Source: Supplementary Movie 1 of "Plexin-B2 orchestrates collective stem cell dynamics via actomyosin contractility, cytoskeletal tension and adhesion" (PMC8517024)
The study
The authors change the level of Plexin-B2, a guidance receptor, in human embryonic stem cells (hESCs, H9/WA09 line) and in neural progenitors derived from them, and study how the cells behave as multicellular groups.

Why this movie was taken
To follow cell shape and filamentous actin live while hESCs form colonies on a Matrigel-coated surface. Three panels, left to right: WT (control), PLXNB2 KO (gene knocked out with CRISPR/Cas9) and PLXNB2 OE (Plexin-B2 overexpressed from a lentivirus). Live cells carry SPY555-Actin, which labels F-actin, and NucSpot, which labels nuclei; the colours are not stated, but red appears to be actin and blue/purple nuclei. Confocal imaging began about 18 h after plating, with one image every 20 min for about 21 h at 37 °C. The printed clock (hh:mm) runs from 00:00 to 20:40; successive video frames may repeat the same time point. Scale bar 100 µm, drawn in the right panel.

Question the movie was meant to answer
How do cell shape, cell arrangement and F-actin distribution change over time in each of the three genotypes, and do the genotypes differ?

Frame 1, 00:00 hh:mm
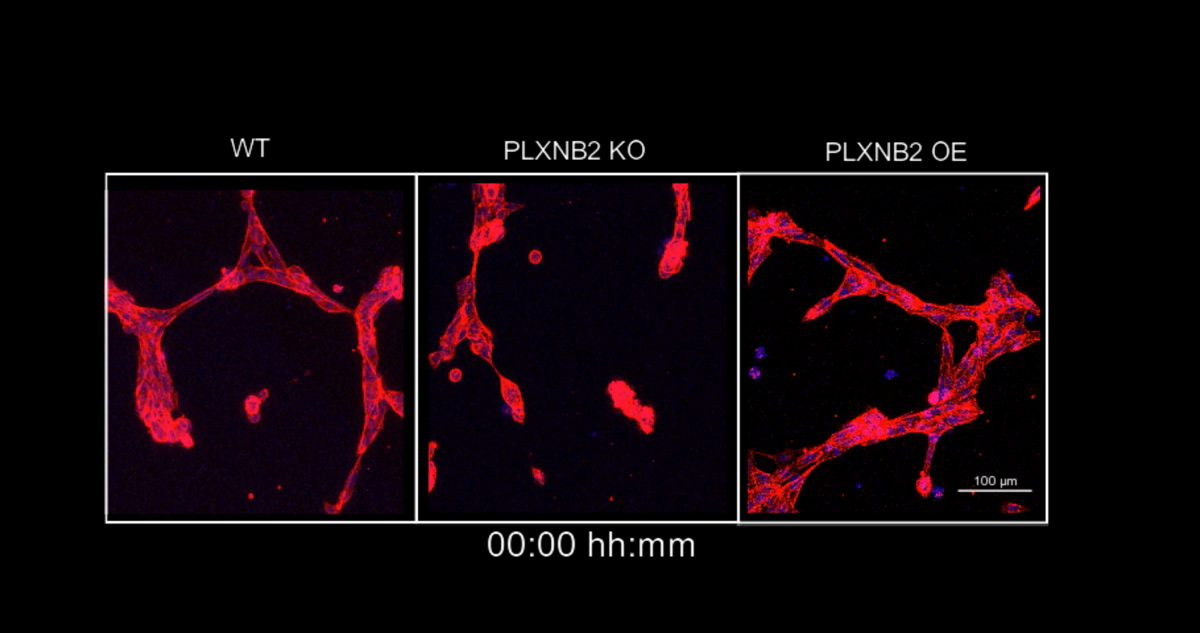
Human embryonic stem cells live as epithelial groups: cadherin junctions hold neighbours together, integrins grip the Matrigel, and the actomyosin cortex sets how strongly cells pull on both. Colony shape emerges from that balance, because tension spreads through junctions while adhesion anchors the group. Plexin-B2 is a semaphorin receptor that, in other work, signals through its cytoplasmic domain to Rap and Rho GTPases, which regulate adhesion and contractility. Removing or overexpressing it therefore probes whether it tunes this balance.

About 18 h after plating, the cells have already assembled into multicellular cords rather than compact round colonies. WT cells form cords joined by narrow bridges of stretched cells, with F-actin outlining cell borders and running along cord edges, as expected if the bridges bear tension. KO cells also join and stretch, but here they form shorter, more broken chains, with an isolated clump and a few rounded single cells. OE cells form a thicker, more continuous network; in the close-up, F-actin fibres and many elongated nuclei align with the cord axis, suggesting cells are stretched along a shared line of tension.

These differences may reflect Plexin-B2 level, but with one field each, local plating density could contribute. SPY555-Actin shows filament distribution, not force itself.

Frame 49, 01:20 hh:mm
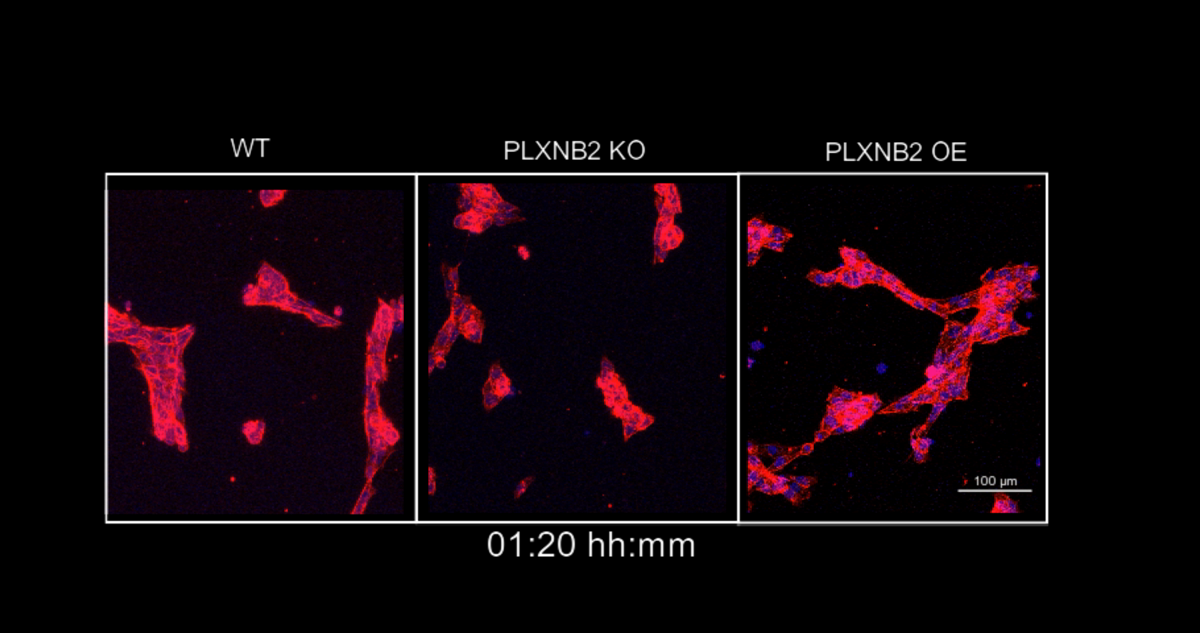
The cords are pulling themselves apart in all three genotypes: contracting cell groups draw on their narrow bridges until these fail, and the freed cells gather into compact islands. In WT, the three bridges around the triangular node part one after another, the upper by 00:40, the right by 01:00 and the left by 01:20. The node then shortens into an island with a tapered tail, supporting the idea that the bridges bore tension. KO cells also lose their thin tethers, so basic contractility does not require Plexin-B2. As one tether thins by 00:40, the spindle beyond it rounds up, forms two round bodies by 01:00 and re-spreads by 01:20, as expected of recoil after release, though a division is possible. The isolated KO clump gains angular, F-actin-edged corners, suggesting renewed spreading on Matrigel.

In OE, the upper cord parts from the group at the field edge between 00:40 and 01:00, leaving an arm tied only to the central mass. Part of the lower cord bunches by 00:20 into a nucleus-dense cluster, and its links thin until just a pointed tip meets the central mass at 01:20. Two adjacent strands meanwhile merge, mostly closing the gap between them.

Actomyosin contraction outpacing junctional or substrate grip is the likely cause. Because all genotypes change together, a shared trigger is possible, such as removal of a ROCK inhibitor if one was used at plating.

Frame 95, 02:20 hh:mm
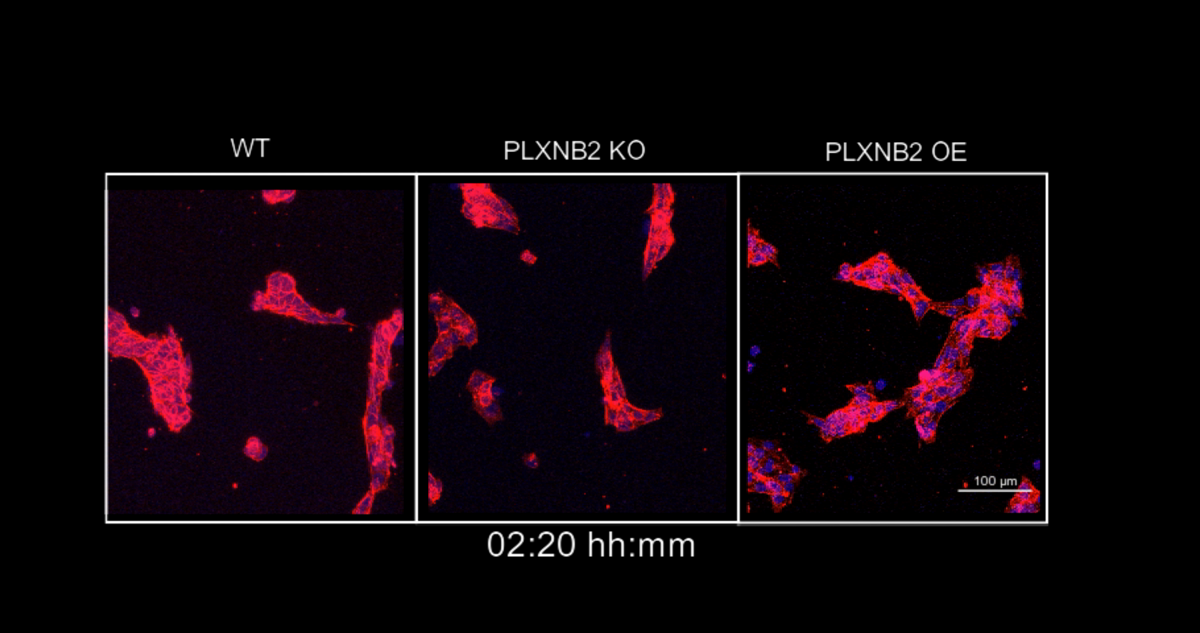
Cell groups are now doing two things at once: shortening along their old cords and re-spreading at their free ends, so the balance is shifting from bridge failure toward remodelling of separate islands. In WT, the large left colony draws in its sharp corner and thickens into a blockier sheet, as expected if cortical and junctional tension smooths its boundary. The detached island keeps its tapered tail, so substrate grip still resists full rounding.

KO cells remain capable of spreading. The left chain broadens into an angular island, and by 01:40 the isolated central clump has bent into an L with two drawn-out, pointed arms.

In OE, the lower cluster loses its tether to the field-edge group by 01:40. At the same time its point contact with the central mass opens into a narrow gap, which a tapered process spans again by 02:00, leaving at most a thin contact. The mass reels in its dangling branch, while the upper arm shortens and its link narrows without clearly breaking. Cells probably pull on Matrigel through these F-actin-rich tips. Genotype differences remain unclear.

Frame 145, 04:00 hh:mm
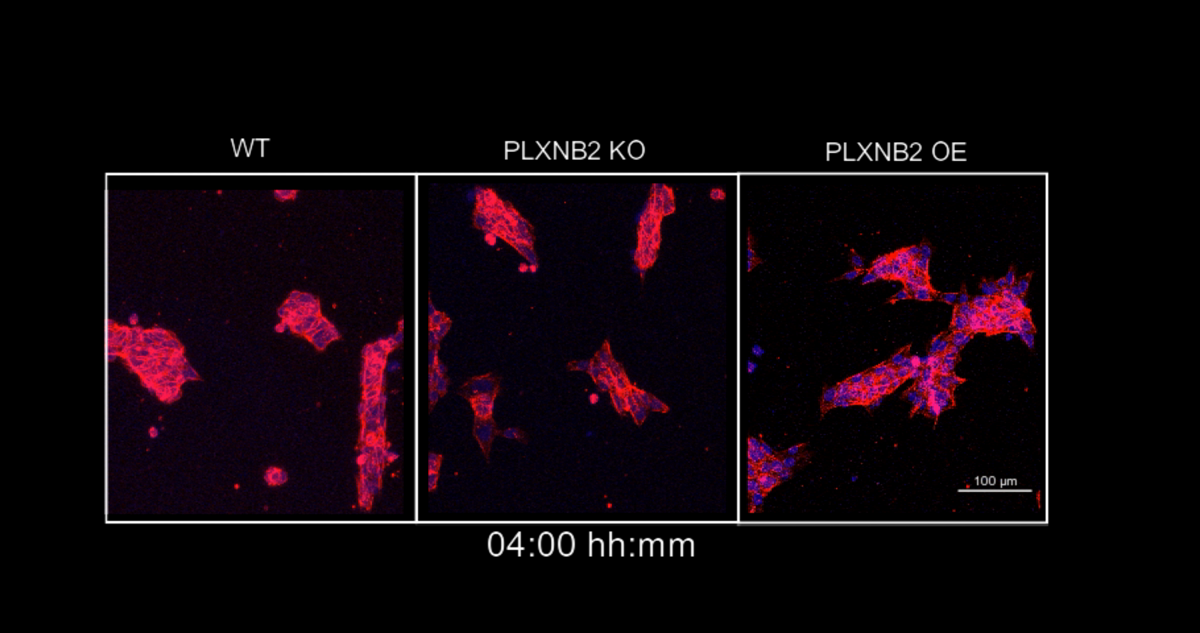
Cell groups are now settling into islands whose outlines record a local contest between contraction and grip. WT grip gives way first: the detached island draws in its tail until only a short, blunt end remains, and the large left colony compacts, though it pushes out one small pointed tip by 04:00.

KO islands contract too, but keep drawn-out corners. The L-shaped group straightens into an oblique bar with several pointed ends, probably adhesion sites that hold while the cells between them shorten. The small left clump stretches, and a nearby single cell, after repeatedly spreading and rounding, appears to reach it by 04:00.

OE groups reconnect: the lower cluster, clearly separated at 02:40, extends back and touches the central mass by 03:40–04:00, probably through protrusion and new cadherin contacts. Its upper bridge survives, edged by concave F-actin cables that suggest shared tension, while cells at free edges extend spikes. WT outlines now look smoothest, but differences in island size and density could explain this.

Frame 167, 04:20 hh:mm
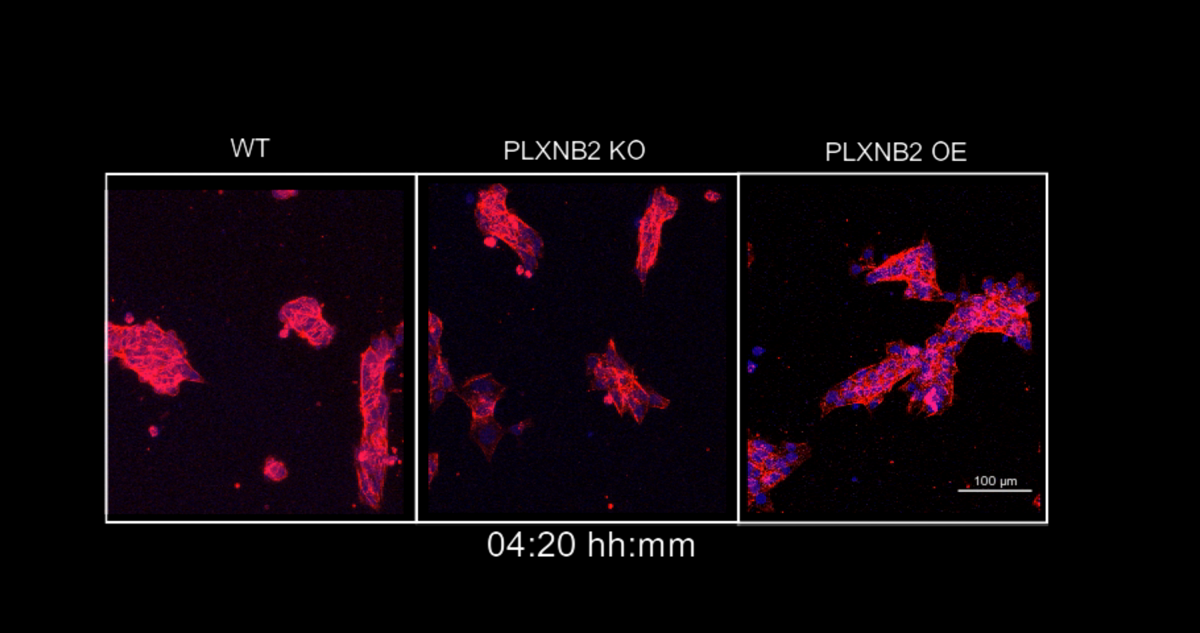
Cell groups keep contracting while losing or moving their footholds, so in one 20-min step some protrusions collapse as others form. OE cells show this most clearly: the lower cluster withdraws its thin spikes, and slender cells along the central mass's upper edge become rounded lobes around their nuclei. That fits local release of adhesion followed by cortical recoil, though some could be rounding for division; no chromosome figures are resolved. The upper OE island tightens into a triangle with straight F-actin edges, leaving rounded cells at its trailing corner, yet its thin bridge holds. The lower cluster's link to the mass also persists, so the reconnection bears load.

KO cells contract just as readily: the oblique bar pulls in its long upper arm and shortens into a compact star, while the small clump flattens and reaches toward the group at the field edge. WT's detached island absorbs its blunt tail, but the left colony lengthens its pointed tip, so WT has not lost protrusive activity.

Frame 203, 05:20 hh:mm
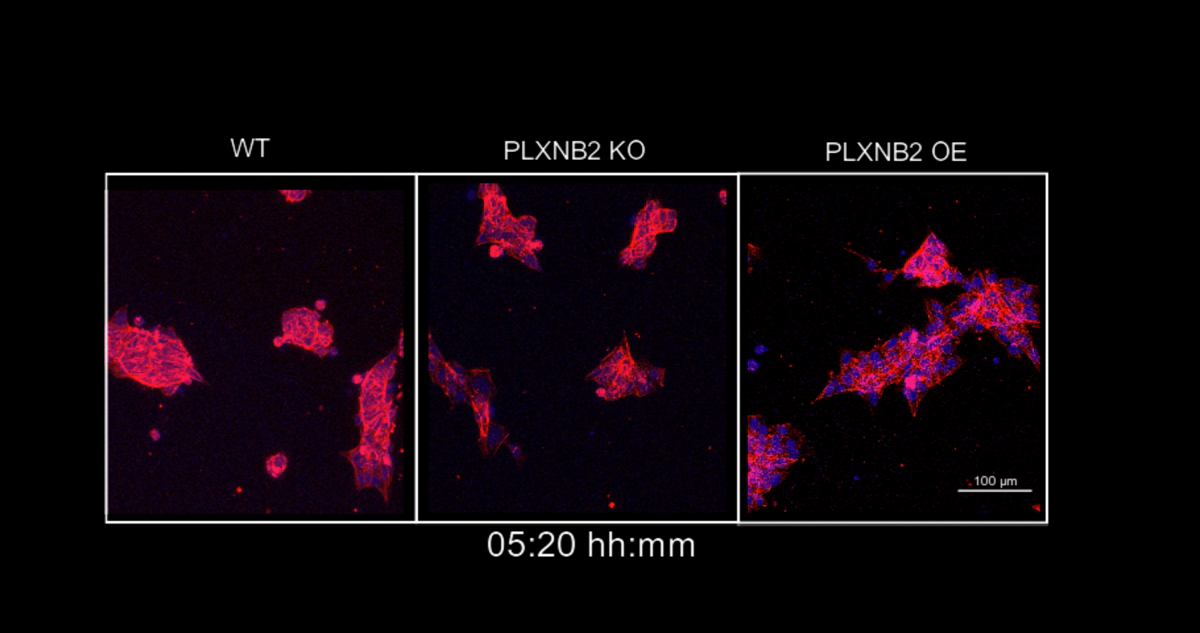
Neighbouring cells are now consolidating branches into broader groups, as expected when cadherin contacts zip together while cells at the margin keep gripping Matrigel. In OE, the notch between the lower cluster's long arm and the adjacent lobe progressively closes, making one thick cord by 05:20. Long F-actin bundles still run along the arm at 05:00, then give way to a finer mesh; cells have probably rearranged and shared out the tension, though a focal shift could contribute. Pointed cells extend from its lower edge, so fusion does not abolish protrusion. The upper OE island compacts toward its short bridge, while cells at its far corner string out behind a thin, reorienting process, showing that those rounded cells could spread again.

KO cells also join: the small clump and the field-edge group form a stretched chain, so this contact does not require Plexin-B2. The upper-right KO bar retracts its tail by 05:00, whereas the central star keeps a long spike. WT's detached island stays compact, but the right colony fans out at its lower end.

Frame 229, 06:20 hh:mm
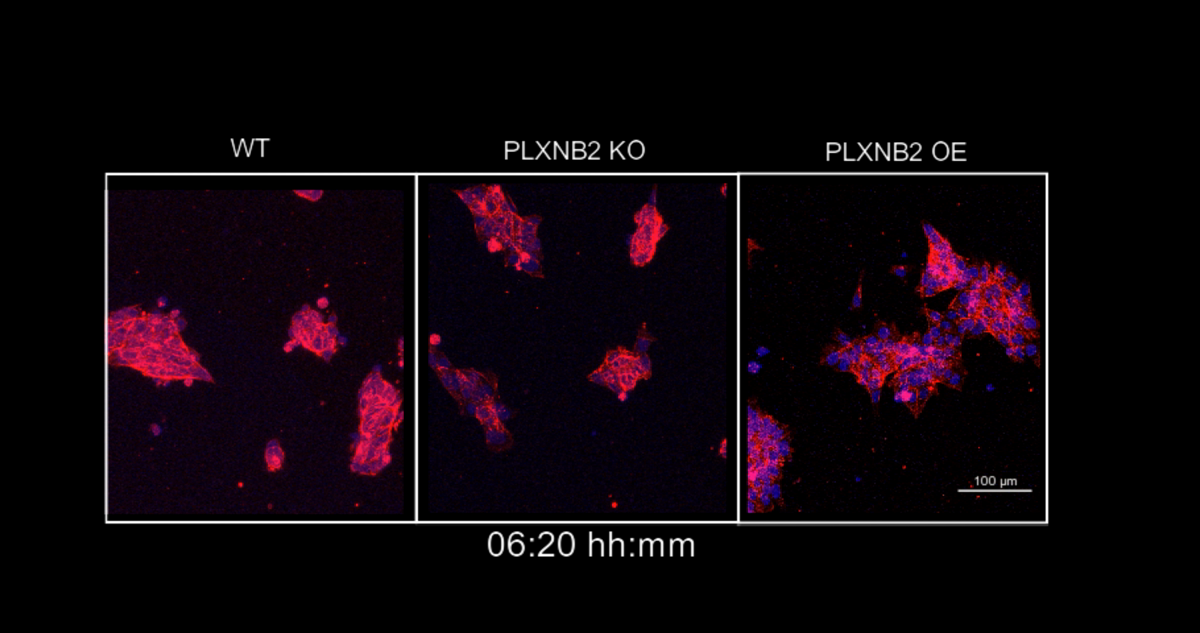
Cell groups keep swapping footholds within 20–40 min, which suggests that adhesions at their margins are short-lived while junctions hold most cells together. In OE, the lower group pulls in its long arm and spreads into a broad, many-pointed sheet, with concave F-actin edges between points that probably mark adhesion sites. The upper island lengthens its tip and draws closer to the central mass; a straight F-actin cable along its base at 05:40 suggests tension. Its trailing cells lose contact: the thin process is gone by 06:00, leaving an isolated cell, and two separate cells, one spindle-shaped, are present by 06:20. Overexpression therefore does not prevent cells from detaching.

KO cells turn over protrusions similarly: the central star loses its spike by 06:00, then extends a new arm, while the field-edge chain absorbs its tail and thickens. WT's right colony holds its lower fan until 06:00, then retracts it, while the left colony's tip broadens into a wedge. Cycling of protrusions is shared by all three genotypes.

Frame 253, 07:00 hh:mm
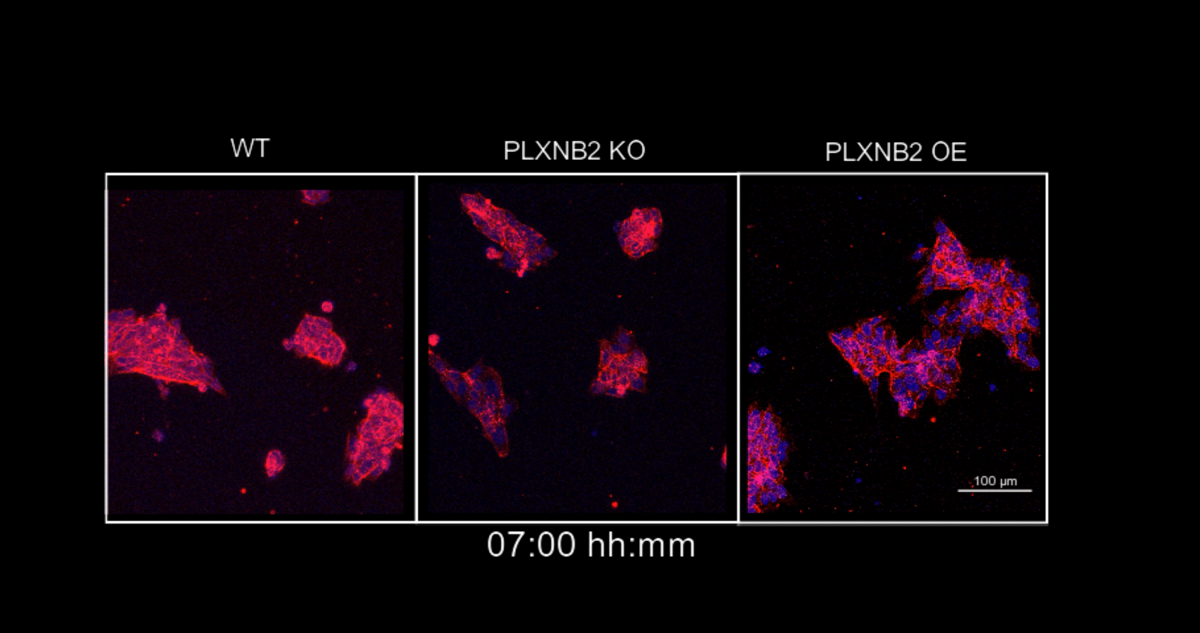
Cell groups are rounding up where grip fails and pulling themselves taut where it holds. KO cells show the first outcome: the upper-right island, held at 06:20 by a thin process at its upper end, loses that foothold by 06:40 and rounds up within one step. The upper-left group narrows into a spindle as its upper end draws in, and the central star absorbs its arm into a blockier island. The lower-left chain instead sharpens its blunt lower end, so KO cells still protrude.

WT's right colony reaches downward at 06:40 while its upper end retracts, then shortens. The left colony lengthens its wedge, with F-actin bundles along the lower edge suggesting aligned tension.

In OE, the upper island broadens its junction with the central mass, probably through new cadherin contacts. The lower sheet reshapes by 07:00 into two lobes around a deepening notch, one a taut, F-actin-edged triangle. The isolated spindle-shaped cell is gone by 06:40, when a cell with a similar thin process sits on the nearby edge of the sheet, so it probably rejoined. The second separate cell reaches the upper island by 07:00. OE remains the most connected, though density could explain that.

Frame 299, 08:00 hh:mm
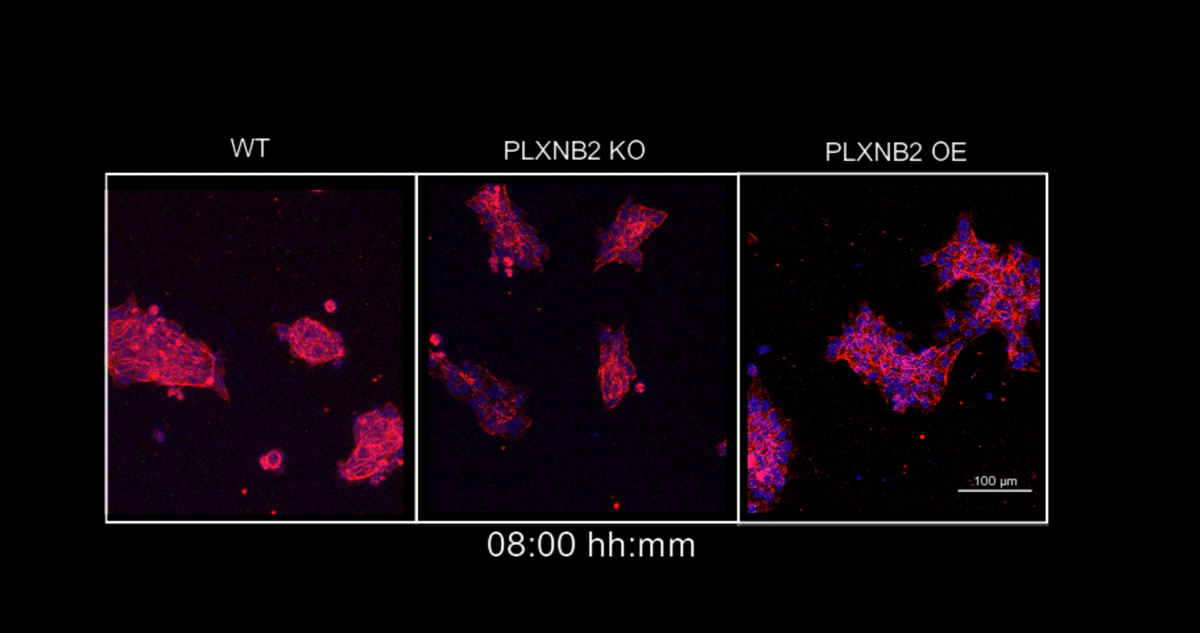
The OE network is turning branches into a compact sheet while loading its remaining bridge. Cells close the notch in the lower group by 07:20, leaving bright F-actin foci and thin spikes at the join, and by 07:40–08:00 a mesh of cell-border F-actin spans it. Cadherin contacts probably zipped together and shared out the tension. As this group compacts, its link to the central mass narrows, with stretched cells and F-actin cables along its concave edge. The bridge holds, so its junctions bear the pull, while the upper island becomes continuous with the central mass.

KO cells show that rounding is reversible: the upper-right island re-spreads by 07:20 and is drawn out between pointed corners by 08:00. The central island narrows into a bar, with a rounded cell at its side from 07:40, while the lower-left chain withdraws its sharp tip and broadens.

WT's detached island smooths into an oval, and its left colony trades its long wedge for a short fan beyond a straight F-actin edge, suggesting stronger boundary tension.

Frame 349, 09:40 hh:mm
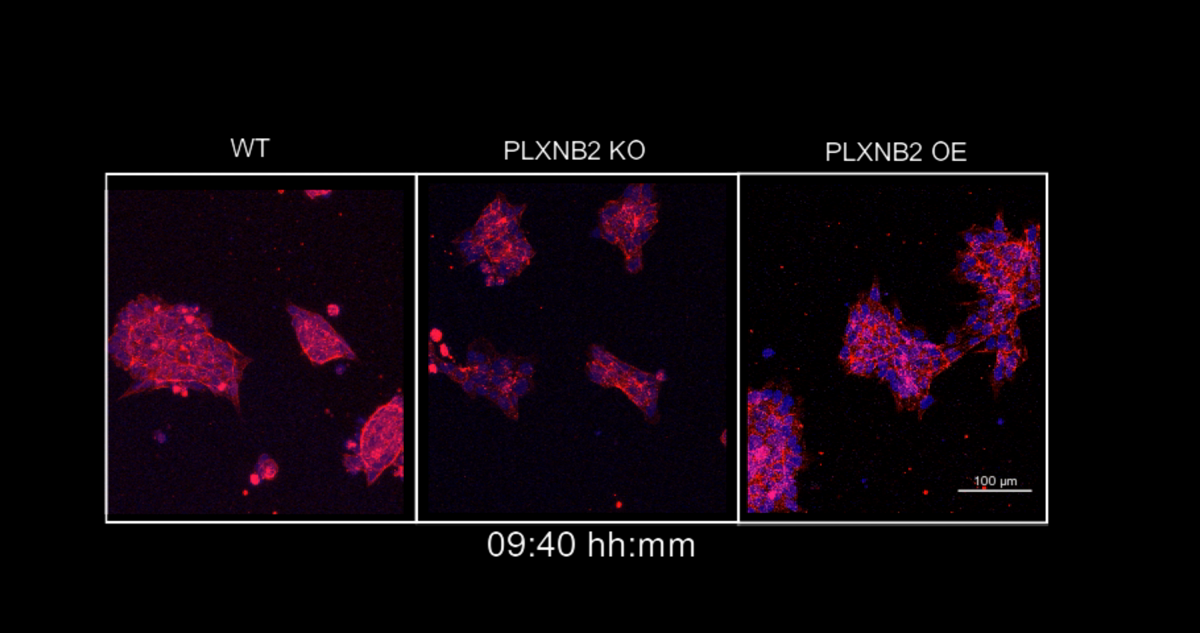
Cell groups are re-spreading between opposing footholds, so tension is lining up along their long axes. WT shows that its rounding was also reversible: the detached island, oval at 08:00, draws out into a two-pointed, F-actin-edged spindle by 09:40. The left colony rounds at its far end while gripping through two lower corners, with curved F-actin between them. The smoother WT outlines noted at 04:00 were therefore a passing state.

KO cells do much the same. The central bar swings oblique and lengthens, its sides bowing inward between splayed ends, while the upper-right island grows a long tail by 09:00, then pulls it back to a blunt knob by 09:40.

In OE, the upper mass absorbs its side arm by 09:00, filling the notch above the bridge. The bridge narrows into a straighter cord with parallel F-actin bundles and elongated nuclei, probably because both masses pull on it. It still holds, consistent with strong cohesion in OE, though bridge thickness and density could also explain its survival.

